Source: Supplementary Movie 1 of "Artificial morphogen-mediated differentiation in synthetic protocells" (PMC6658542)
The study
The authors use acoustic standing waves to make regular square arrays of membrane-free coacervate micro-droplets (cell-free model protocells made of the polycation PDDA and ATP), fixed by adhesion to PEGylated glass. They expose the arrays to chemical additives, either mixed evenly or as gradients, and examine how the droplets respond.

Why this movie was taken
It is one of the even-mixing experiments, with no gradient. After washing, the sound field was switched off and 500 µL of 4 mM sodium phosphotungstate (POM, a polyanionic cluster that binds PDDA) was added to the chamber with vigorous stirring, giving 2 mM final. Single-panel greyscale optical microscopy, no fluorescent marker; 25 array droplets (5 × 5) are in view. For the arrays in general, mean starting droplet diameter is about 68 µm and centre-to-centre spacing 110 µm. No clock or scale bar is visible in the frames supplied; the frame interval is not known.

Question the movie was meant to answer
Does the appearance or internal structure of the droplets change after POM is added, how, and is the response alike across the array?

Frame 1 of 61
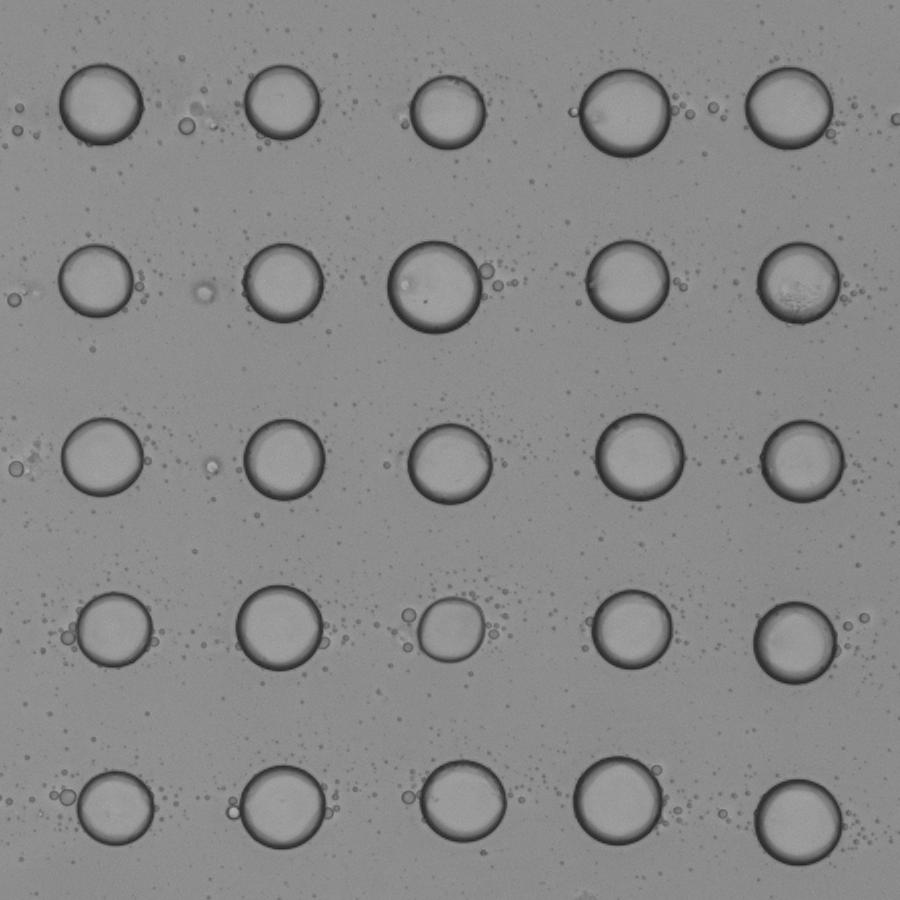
Each droplet is a membrane-free protocell, a liquid phase in which the polycation PDDA and polyanionic ATP hold each other by many weak, exchanging charge pairs. That liquid is denser in polymer and nucleotide than the surrounding water, and interfacial tension alone bounds it. The acoustic field gathered the coacervate at its nodes, where small droplets presumably merged into one large one per site, and adhesion to PEGylated glass now holds them in place with the sound off.

The experiment tests how this ion-paired liquid responds when POM, a compact and highly charged cluster, reaches every droplet at once and competes with ATP for PDDA. In earlier work on similar coacervates, POM built a PDDA-rich outer membrane and opened a water-filled interior, so the interface and core are the places to watch.

Here the 25 droplets still look like intact, single-phase coacervate: nearly round, with mostly clear, even interiors and a smooth rim, whose darkness is refraction at the curved edge and not evidence of a membrane. They are not identical: sizes vary, one small droplet in the fourth row has a faint rim, probably because it is flatter, and one at the end of the second row has a grainy patch. Tiny uncaptured droplets lie around them. If POM has already arrived, it has produced no array-wide change yet.

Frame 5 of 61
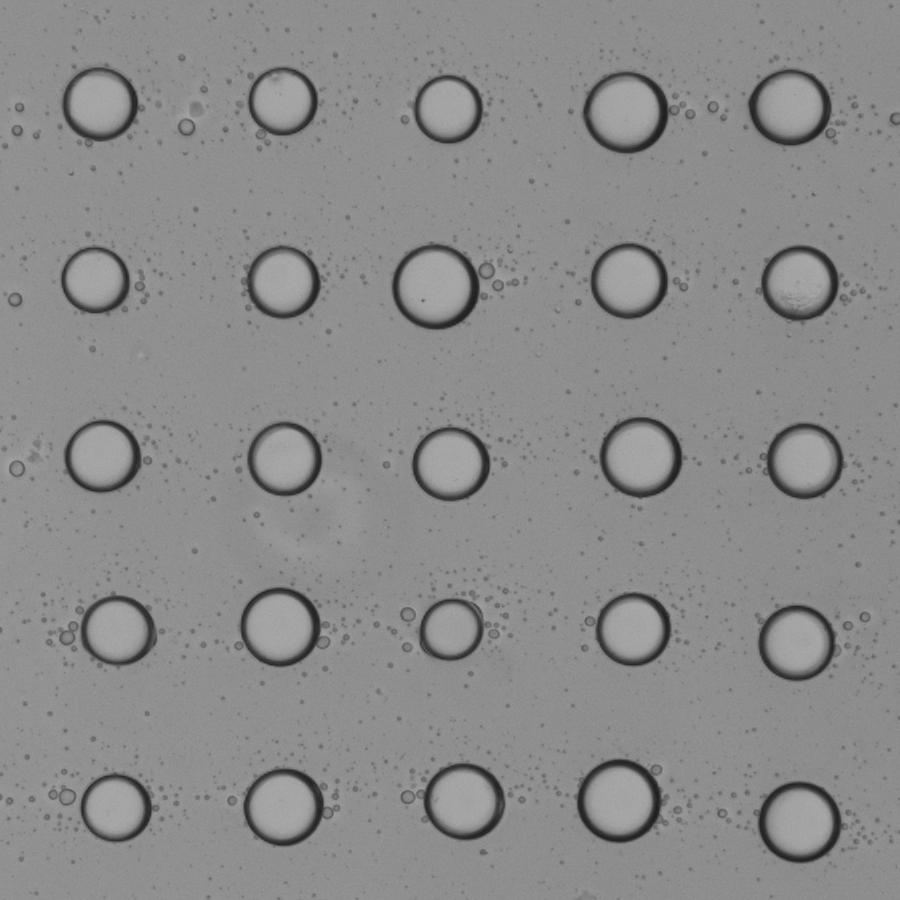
The protocells have begun to respond, and together: after several frames with no size change, all 25 shrink abruptly within one frame interval, most losing roughly 6 to 10% of their diameter while keeping their sites. Stray droplets that had been drifting between them have gone, consistent with stirring, so POM has probably just reached the array.

The likely cause is that POM, a much stronger partner for PDDA than ATP, cross-links the chains, drawing the coacervate tighter and expelling water and some ATP. The darker, sharper rims and brighter interiors fit a denser, more refractive liquid, and even the faint-rimmed small droplet now has a distinct edge. That could also mean the droplets are pulling in from the glass and standing taller at constant volume; a top view cannot separate this from water loss, and a focus shift may add contrast.

A POM–PDDA skin may be starting to form, but no separate membrane or water-filled cavity is visible yet.

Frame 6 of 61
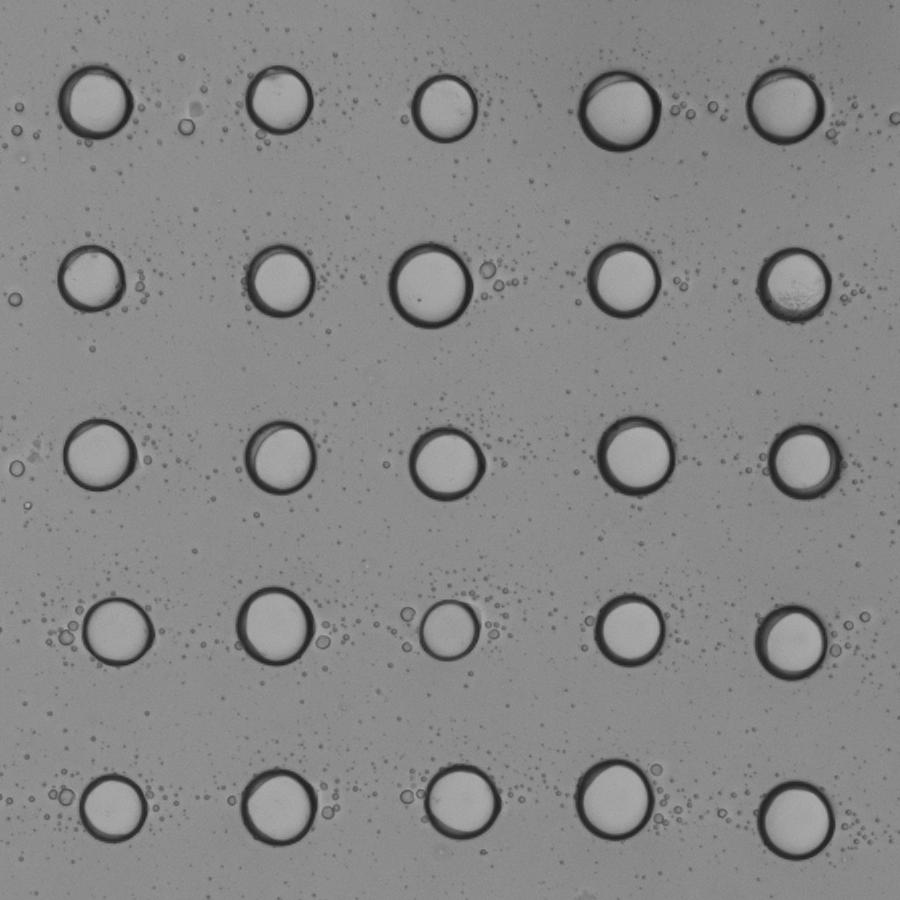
The protocells are now being deformed and partly moved as well as contracting. Most shift slightly to the same side while small droplets on the glass beside them stay put, so this is not stage drift. The trailing edge pulls in more than the leading edge advances. Many narrow by a few percent along this direction but barely across it, which uniform water loss alone would not produce. Stirring flow probably pushes bodies that POM has made taller and less spread, while parts of the contact line stay stuck, leaving slight corners on several trailing rims. This supports the earlier idea that the droplets are pulling in from the glass.

Rims have thickened unevenly, and many show an inner crescent, usually on the leading or upper side. It could be the offset footprint beneath a wider body, or an early POM–PDDA skin. The response is array-wide but uneven: a few droplets hardly move, and one at the end of the third row has its crescent opposite. Interiors remain clear, with no definite cavity.

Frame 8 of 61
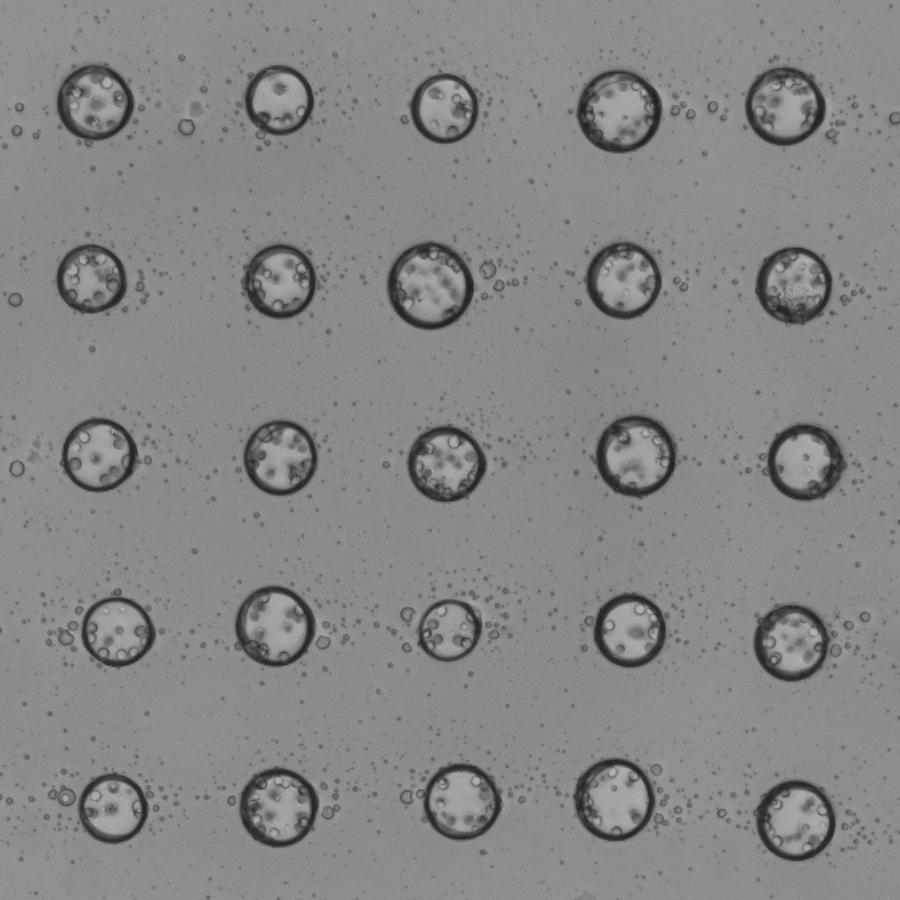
The protocells are now separating internally: all 25, clear two frames ago, fill with small round vacuoles that appear together in one frame interval and enlarge in the next. Sharp ones line the rim while blurred ones overlie the centre, as expected if many sit out of focus near the upper or lower surface, so they probably nucleate close to the interface, where POM arrives first.

POM is probably displacing ATP from PDDA, so water and freed ions that the coacervate no longer holds collect as watery pockets. A POM–PDDA skin could trap them and let osmosis add water, but no separate membrane is resolved. The contraction has stopped and nearly every droplet has already widened by about 1%, so water may be starting to enter; with so small a change, redistribution of internal water with slight flattening would also fit. Without a label, the watery content is inferred.

Onset is shared, but vacuole number and placement vary; the second droplet in the top row has few, mostly along one side.

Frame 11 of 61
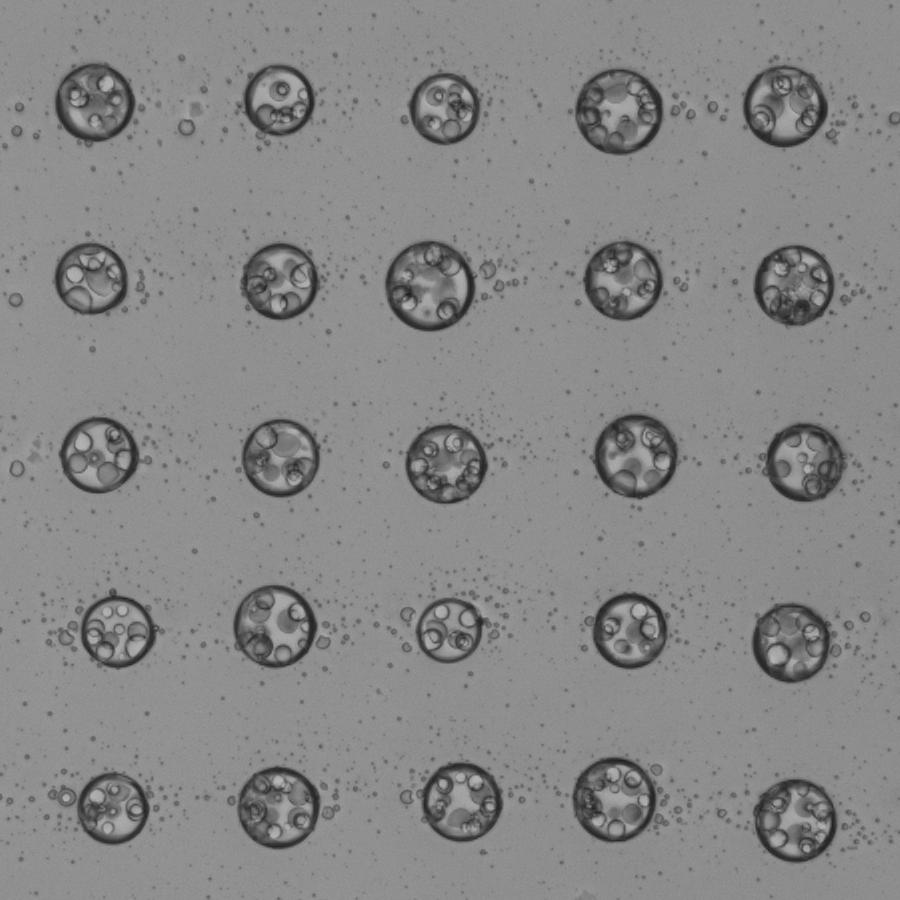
The protocells are now swelling from within as their vacuoles grow and merge. Across the array, the many small pockets give way to fewer, larger ones, and outer diameters widen by roughly 3 to 5%, reversing part of the earlier contraction. Internal redistribution alone would not widen the bodies unless they also flattened, so water is probably entering, drawn by ATP and counterions that POM has displaced from PDDA.

In the last droplet of the fourth row, neighbouring pockets fuse into one lobed vacuole that rounds up by the next frame. The coacervate between them therefore still flows, and interfacial tension still shapes it; it has not set into a gel throughout. The once bright middles of the bodies dim to below the surrounding medium and the rims become less dark, as expected when watery pockets break up one uniform, refractive liquid.

Sharp vacuoles stay mostly peripheral, while blurred ones spread across the middle above or below the focal plane, leaving a shrinking bright patch of unbroken coacervate. Rings within rings could be nested compartments or vacuoles overlapping at different heights. Pocket number and size still differ between droplets, and no distinct outer membrane is resolved.

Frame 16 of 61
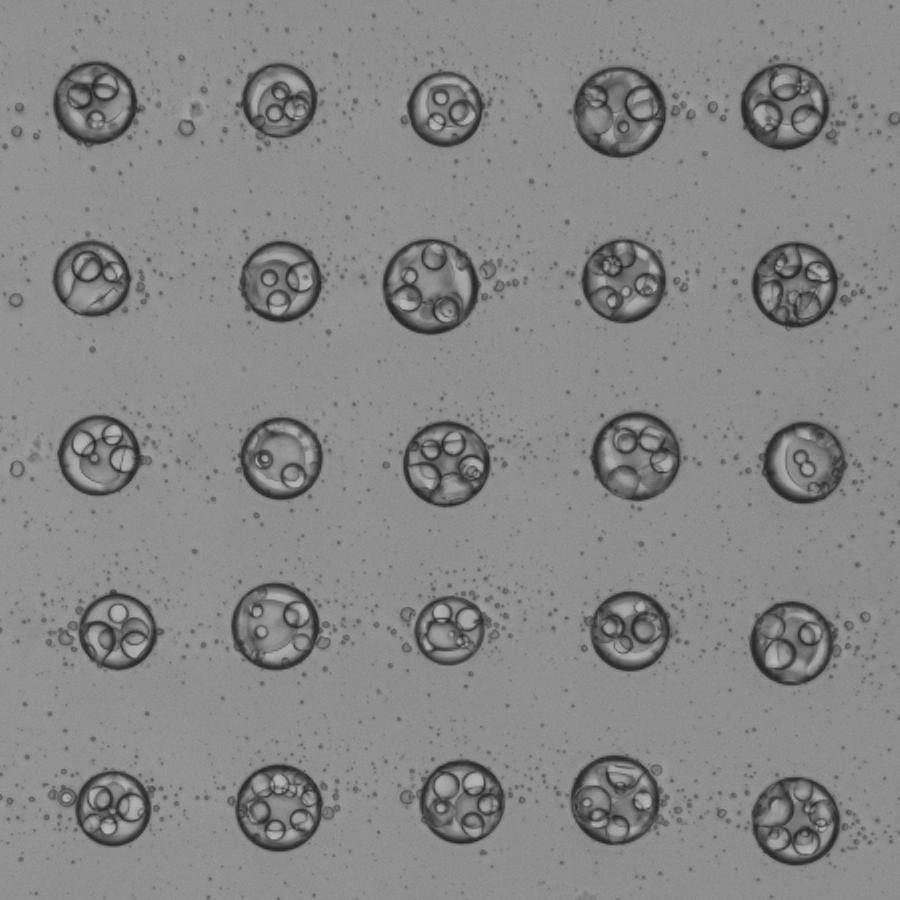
The protocells are still taking up water while their vacuoles coarsen. Most droplets gain roughly another 5 to 7% in diameter, which brings the typical body back to its width before the contraction, while small droplets on the glass beside them barely change. Because fusion alone conserves volume, continuing water entry best explains the swelling, probably drawn in osmotically by ATP and counterions released as POM binds PDDA; some flattening cannot be excluded.

Swelling is gradual, but pockets disappear stepwise, leaving most droplets with a few large, rounded vacuoles. The coacervate between them therefore still drains and ruptures. Thin lines cross some droplets, notably the first in the second row, probably thinned coacervate films or overlapping vacuole edges.

The last droplet of the third row goes further. One vacuole expands from its side over several frames and takes in its neighbours, until its thin edge forms a broad inner outline with two small rings in front of or behind it. That history favours a growing watery lumen, with bright unbroken coacervate pushed to the side. A similar broad compartment opens in the second droplet of the fourth row. The fourth droplet of the second row still has several small pockets, so the pace differs across the array. The rim stays smooth and round, with no separate membrane resolved.

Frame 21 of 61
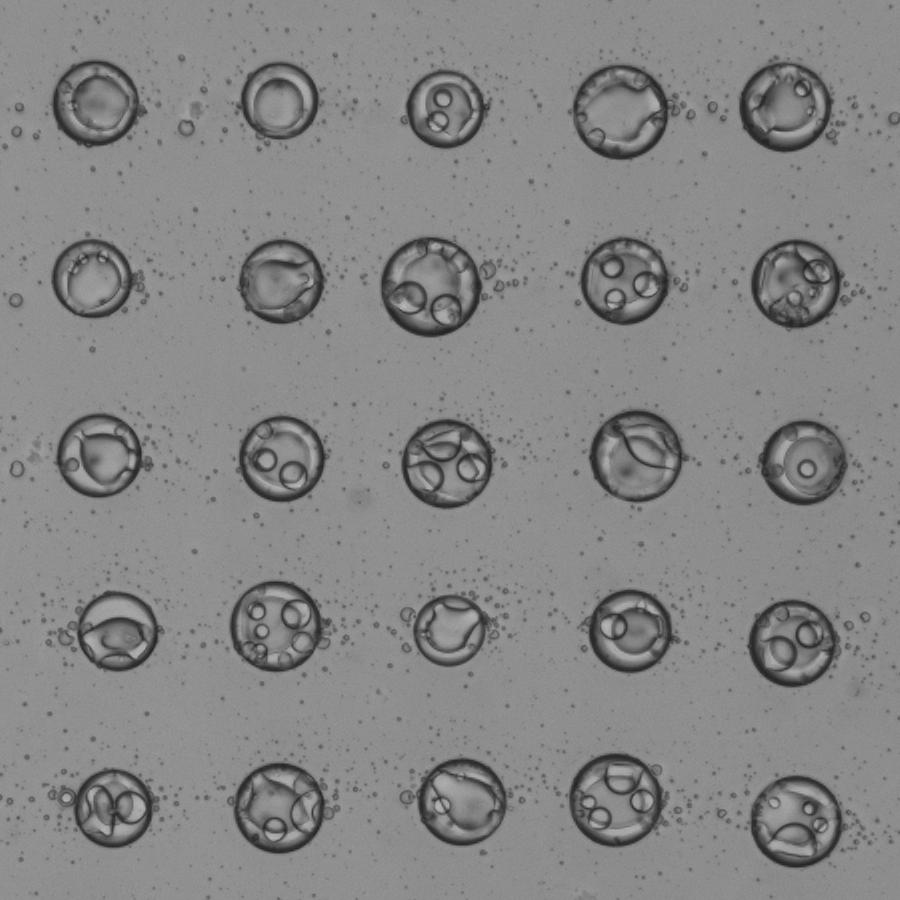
The protocells are reorganising from many vacuoles toward one dominant internal boundary, as coalescence runs to completion one droplet at a time. The second droplet of the top row lost its cluster of pockets early and now has a single smooth inner ring. The second in the second row changed only in the last frame interval, and its lobed, drawn-out outline has probably not yet relaxed. Abrupt rupture followed by rounding means the inner coacervate is still liquid.

Bodies widen by another 3 to 5%, more slowly than before and now beyond their starting width, so merging outpaces the visible swelling. The broad outline is most likely a watery lumen, matching POM-made coacervate vesicles in earlier work (PMC6941959). In the fourth droplet of the second row it lies behind three small rings, bordered by a bright crescent like the original coacervate, as though a central vacuole had spread beneath or above smaller ones. A coacervate core encircled by merged vacuoles fits this less well but is not excluded.

Onset was shared, but timing now diverges: the second droplet of the fourth row still holds several pockets. Chance film rupture and differing starting vacuole layouts could explain this without uneven POM.

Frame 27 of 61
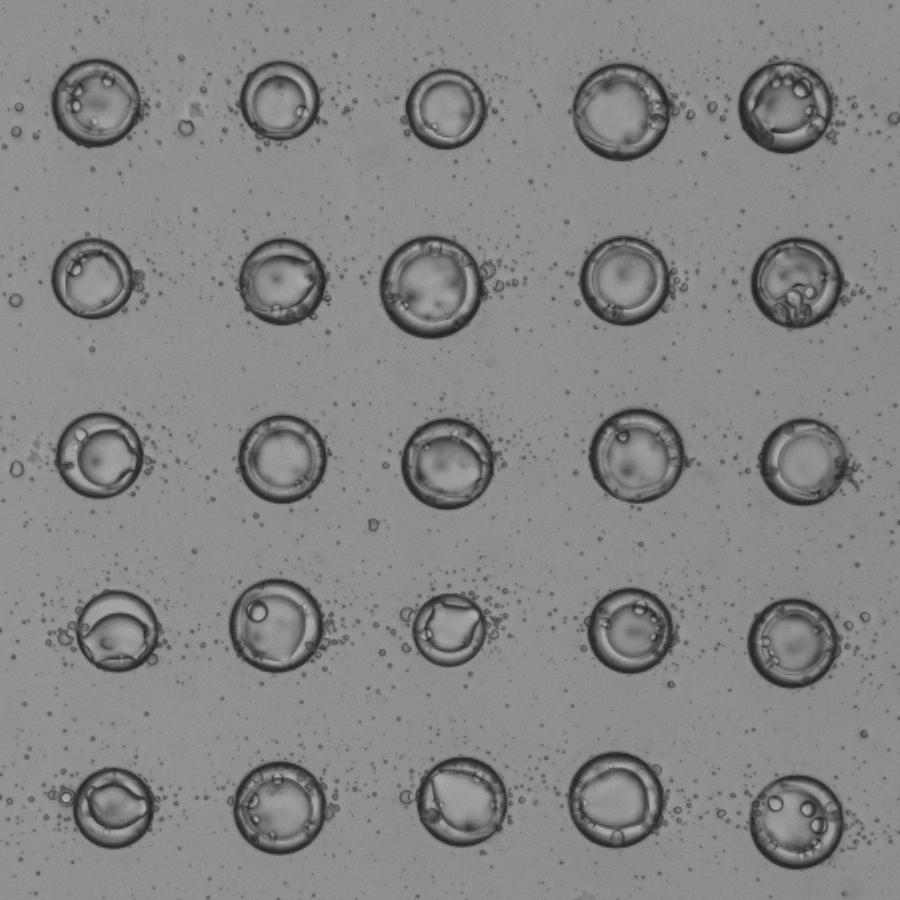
Most protocells have now simplified to one dominant internal boundary, each by its own sequence of sudden ruptures. In the central droplet, one partition breaks, the rest reorganise into a scalloped outline, and this relaxes to a smooth oval; its neighbour above loses two pockets in turn and briefly keeps a pointed tail that retracts. In these droplets interfacial tension still outruns any gelation.

Rounding is not universal. The third droplet of the fourth row has kept a sharply angular inner outline throughout these frames, and the first of the fifth row takes one on and holds it. Their boundaries are probably pinned by remaining films or adhesion, or locally stiffened by POM–PDDA.

In the fourth droplet of the second row, the broad ring left after the small rings vanish was already present behind them. The small rings were therefore probably separate pockets in front of or behind a larger compartment, and their rupture joined them to it. This strengthens the reading of a single watery lumen inside a coacervate layer.

Bodies widen only another 2–4%, so water entry looks slow. Small pockets persist or newly sharpen near the inner boundary, suggesting that phase separation continues. The last droplets of the second and fifth rows lag, but outcomes are converging. No outer membrane is resolved.

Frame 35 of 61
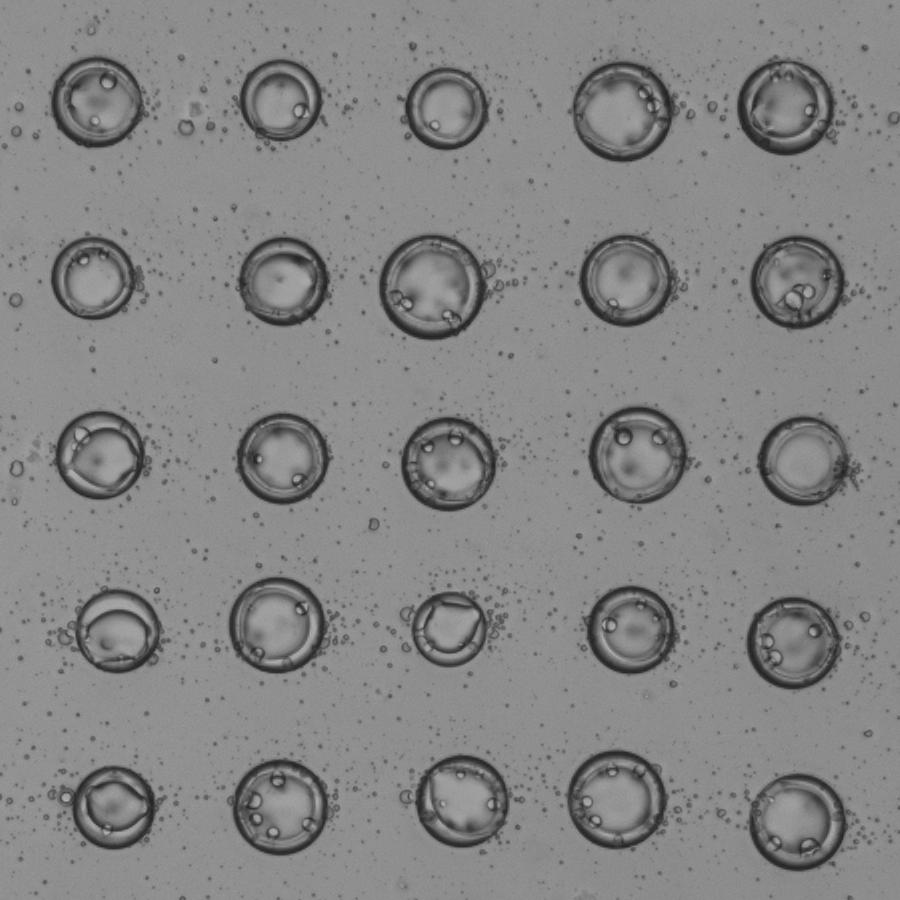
The protocells are now running two processes at once: the last large partitions keep rupturing, while a new generation of small pockets grows along the inner boundary. The second droplet of the fourth row abruptly loses its large vacuole, and the last of the fifth row trades its cluster for a broad ring, so two of the laggards have caught up. The second droplet of the third row, smooth at first, gains small pockets that appear and then enlarge over several frames, which a focus change alone would not easily explain. Similar pockets grow across the bottom row.

POM is probably still displacing ATP and freeing water within the remaining coacervate, though some rings could be coacervate beads rather than watery pockets. Bodies widen by only about 2–3%, so swelling is levelling off.

Angular inner outlines in the third droplet of the fourth row and the first of the fifth persist while other boundaries have rounded. The longer they hold, the more likely it is that films or adhesion pin them, or that POM–PDDA has stiffened them locally. A distinct outer membrane remains unresolved.

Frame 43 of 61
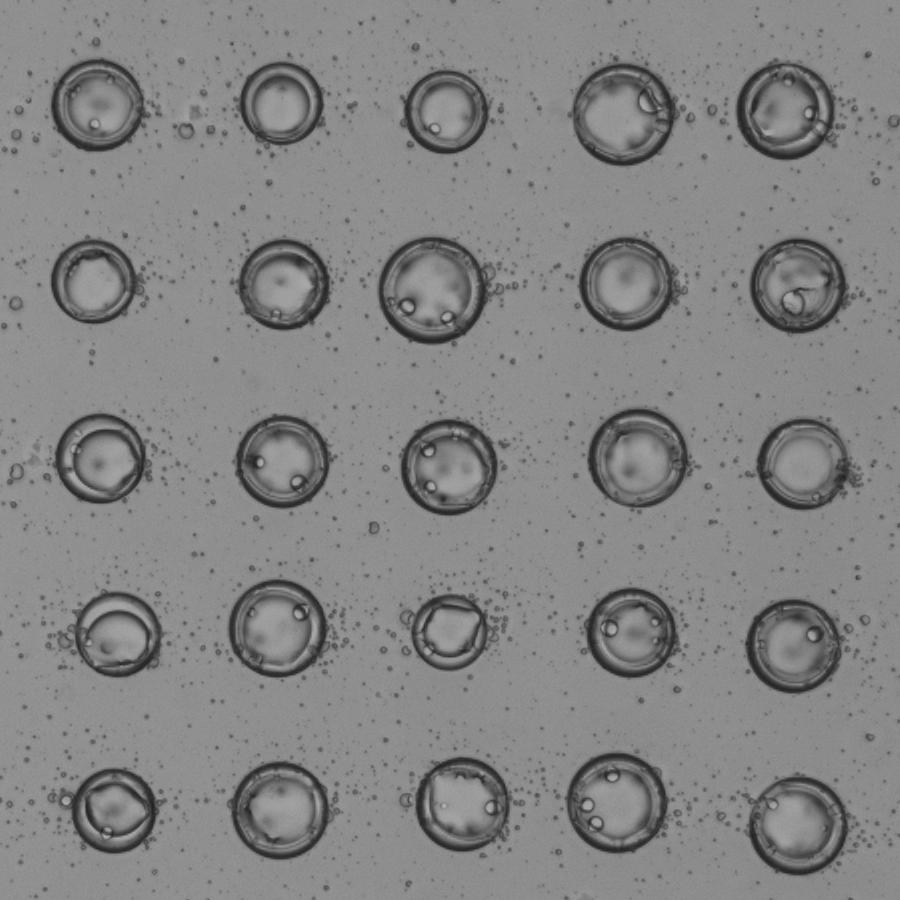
The protocells are now clearing much of the second generation of pockets, so fusion is outpacing new phase separation. The fourth droplet of the third row keeps two pockets unchanged for several frames, then loses both within two frame intervals. A dark remnant is left on the inner boundary and has mostly smoothed by the next frame, probably a ruptured film recoiling. The second droplet of the fifth row loses its pockets in steps, and the paired rings in the last droplet of the second row join into one with a drawn-out tail.

No body shrinks when its pockets vanish, so their contents probably join a larger internal compartment and do not leak out. That favours watery pockets over coacervate beads and fits a shared watery lumen, though drainage into a peripheral compartment remains possible.

Widening is only about 1–2%, so swelling is close to a plateau. Some pockets persist or enlarge, and the angular outline in the third droplet of the fourth row barely changes, supporting pinning or local stiffening.

